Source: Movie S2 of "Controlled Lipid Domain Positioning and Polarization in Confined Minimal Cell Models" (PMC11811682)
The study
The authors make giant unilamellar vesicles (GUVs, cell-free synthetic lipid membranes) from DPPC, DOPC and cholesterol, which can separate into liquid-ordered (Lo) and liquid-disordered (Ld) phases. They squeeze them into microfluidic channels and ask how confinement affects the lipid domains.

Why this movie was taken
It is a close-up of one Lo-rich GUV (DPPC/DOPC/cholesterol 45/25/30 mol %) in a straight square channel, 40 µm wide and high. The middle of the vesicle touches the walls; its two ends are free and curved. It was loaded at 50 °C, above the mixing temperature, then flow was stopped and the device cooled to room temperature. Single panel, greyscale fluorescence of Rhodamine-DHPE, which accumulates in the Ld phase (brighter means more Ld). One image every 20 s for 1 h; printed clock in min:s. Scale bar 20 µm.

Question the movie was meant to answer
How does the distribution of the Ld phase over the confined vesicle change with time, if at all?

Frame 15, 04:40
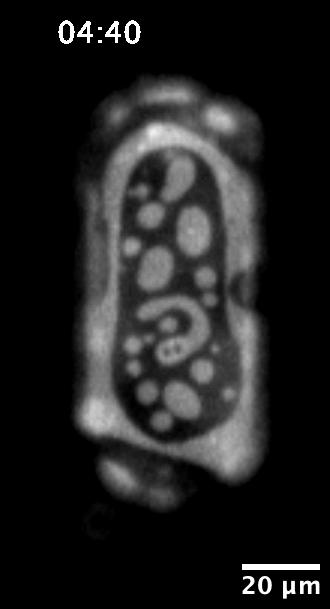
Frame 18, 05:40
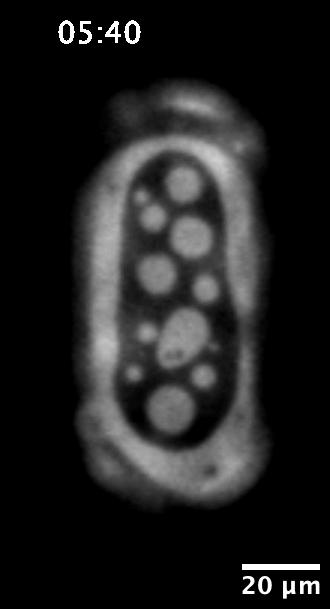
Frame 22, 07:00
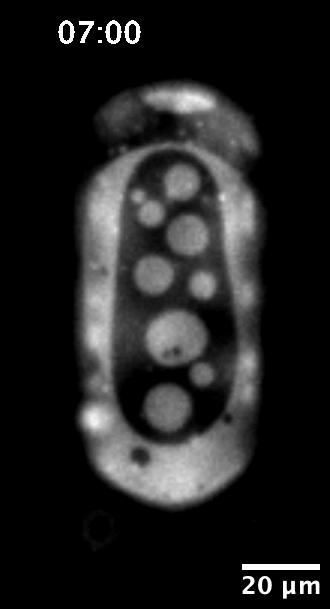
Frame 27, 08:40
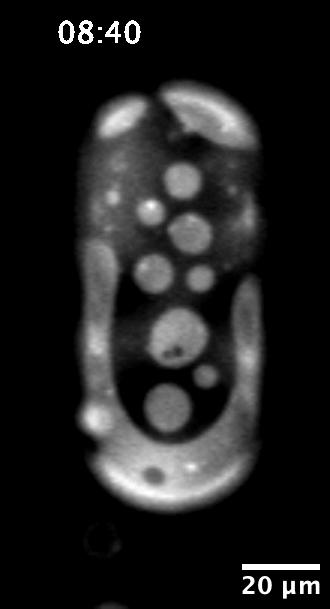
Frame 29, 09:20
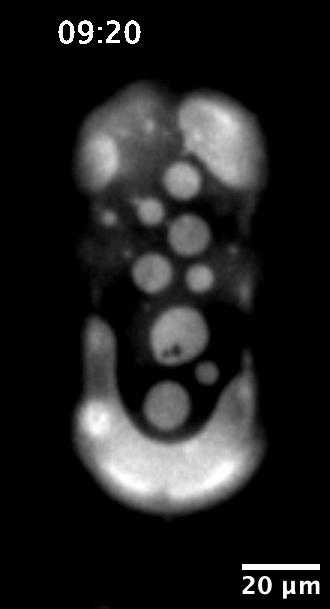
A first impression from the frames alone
The 'trapped' Lo inclusions stay fixed to the channel while the Ld island slides past them. Seen: in the fixed close-up, the paired dark spots hold nearly the same laboratory position, spacing (about 2.5 µm) and orientation from 04:40 to 22:00, while the Ld around them goes from hook to oval to disc. The surviving spot then stays within roughly 2-3 µm until 60:00. Over the same time the island's lower rim moves about 10 µm toward the lower cap, so the spot passes from the island's lower edge to its upper edge. The island is oval or egg-shaped at times late in the movie (about 41:00-53:00), with the spot near its narrow end. Established: a freely trapped Lo domain should diffuse within the island and travel with it. Inference: the spots are Lo membrane held at discrete wall sites (adhesion, surface roughness or stuck material). This revises the notes, which explain their persistence only by trapping inside Ld. No dark spot is evident there in the mixed membrane at 03:20, which argues against a simple shadow. The wall would then act by point pinning as well as by smooth drag.

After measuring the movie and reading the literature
Dark membrane spot stays put as surroundings slide
In one synthetic vesicle squeezed into a narrow channel, a tiny dark patch stayed within about a micrometre of one place for 55 minutes while the fluid membrane island around it slid about 7 micrometres past; what holds the patch was not seen.

Two questions could not be answered here: whether the spot touches a discrete site on the wall, which this kind of image cannot show, and whether it is truly Lo membrane, which the second dye in Movie S1 leaves undecided because colour coding corrupts fine detail.

What is seen is one event in one vesicle. A vesicle pressed against channel walls demixes on cooling; a few round Ld islands remain on its flat side. The largest contains two small dark spots, one of which vanishes at frame 72. The movie was shifted to follow the vesicle, so I mapped it onto Movie S1 and removed drift using a neighbouring vesicle. The surviving spot then stays within 0.72 um of its reference position, in binned medians from frame 15 to 181, while the island centre moves about 7.5 um. The spot goes from 3.3 um below the island centre to 4.0 um above it, which needs no registration. The uncorrected creep of 2.8 um is mostly a registration artefact.

Several details of the first reading change. The spacing is about 3 um, the pair turned by about 12 degrees, and the late egg shape is not supported by ellipse fits, so I do not use it. The spots are absent before demixing, so a fixed shadow is unlikely.

Simple trapping predicts a spot that travels with its island; it does not. A dark inclusion in the lower cap of the same vesicle moves freely by eye, which makes wall contact the likely difference. That is inference. Against a special hold on Lo, one of four Ld islands moved only 1.1 um while three moved 5.4-6.4 um. In Movie S4, three of five Lo wall domains shift at most 0.7 um after removing their common movement and two shift 3-4 um, so smooth wall friction remains a close rival. The apparent merger at frame 72 does not conserve darkness and coincides with a possible focus change. An object stuck at the wall is not excluded.

In the source passages, Figure 2 and supplement read, the fixed inclusion is not mentioned. Pinning of domains by a supporting surface is known. What is left is a single unrepeated case of an inclusion staying while its host island slides past. Interference contrast, an uncompressed Lo channel and a second vesicle at the same place would decide the cause.

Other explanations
1. Strong smooth wall friction, no special sites (about 35%). For: in S4, after removing the common shift (computed by hand), 3 of 5 Lo wall domains move at most 0.7 um between frames 43 and 181. Against: the other 2 of 5 move about 3 and 4 um, though positions are noisy; raw S4 displacements are 1.7-5.3 um. Not excluded.
2. Free trapping with chance stillness (under 5%). Against: spot and island decouple by more than 7 um.
3. Shadow or camera defect (about 3%). Against: absent at frames 11-12; the S1 field drifts about 10 px while the spot stays with the vesicle.
4. Debris, bump or unlabelled object at the wall (about 15%). For: the decoded Lo-dye channel is dark at the spot where Lo should be brighter. Against: fine detail in that channel copies the red one (high-pass correlation 0.51-0.73). A luma reconstruction gives about -1.5 to -2 at frames 19-31 and 43-71 (against Lo), about +3 at 73-86 (for Lo) and about -1 at 100-150, versus a matrix-island contrast of only a few grey levels. Undecided.
5. Merger of the two spots at frame 72 as evidence of fluid Lo: weak. The larger widens (sigma 1.15 to 1.7 um), but integrated darkness roughly doubles (5.8 + 1.8 to about 15 um2) instead of being conserved, the spot shifts away from the lost one in the S2 frame, and the island appears to shrink at the same time, so a focus change may contribute. It later falls to 3-5 um2, with poor fits near the rim.
6. S2 registration artefact: explains the apparent creep of the spot, not the relative sliding.

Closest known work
Nearest opened: PMC7474073 (Rinaldin 2020; passages). Same: a supporting surface sets where Lo/Ld domains sit. Differs: equilibrium pinning by designed curvature on colloid-supported membranes. What is left as new: in one confined vesicle, an inclusion that keeps its place while its host island slides past.
PMC11811682 (source; opened): same vesicle, reports domain transport, not fixed inclusions.
PMC3957580 (abstract only): actin pinning sites on a supported bilayer shape Lo/Ld patterns; biochemical pins.
PMC3565373 (abstract only): theory of adhesion and phase separation.
Feriani 2015, soft pinning of liquid domains on topographical caps: title only, in the reference list of PMC7474073; not opened. Four searches on adhesion, pinning and wall friction found no closer case, but cover only open papers by title and abstract.

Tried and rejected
First island segmentation locked onto the lower cap; a threshold tracker failed late, replaced by radial edge tracking. A run crashed on wrong start positions. The S2 frame as laboratory frame was rejected. Lo-dye signal was first measured off-centre, redone, then judged unreliable because of colour coding. Debris as a fixed marker failed: its search hit the window border. Withdrawn on checking: the egg-shaped rim as evidence of pinning (ellipse fits nearly round), growth in place as evidence of Lo (focus changes the depth: 0.40 at frame 25 between 0.67 and 0.69), and the merger as strong evidence.

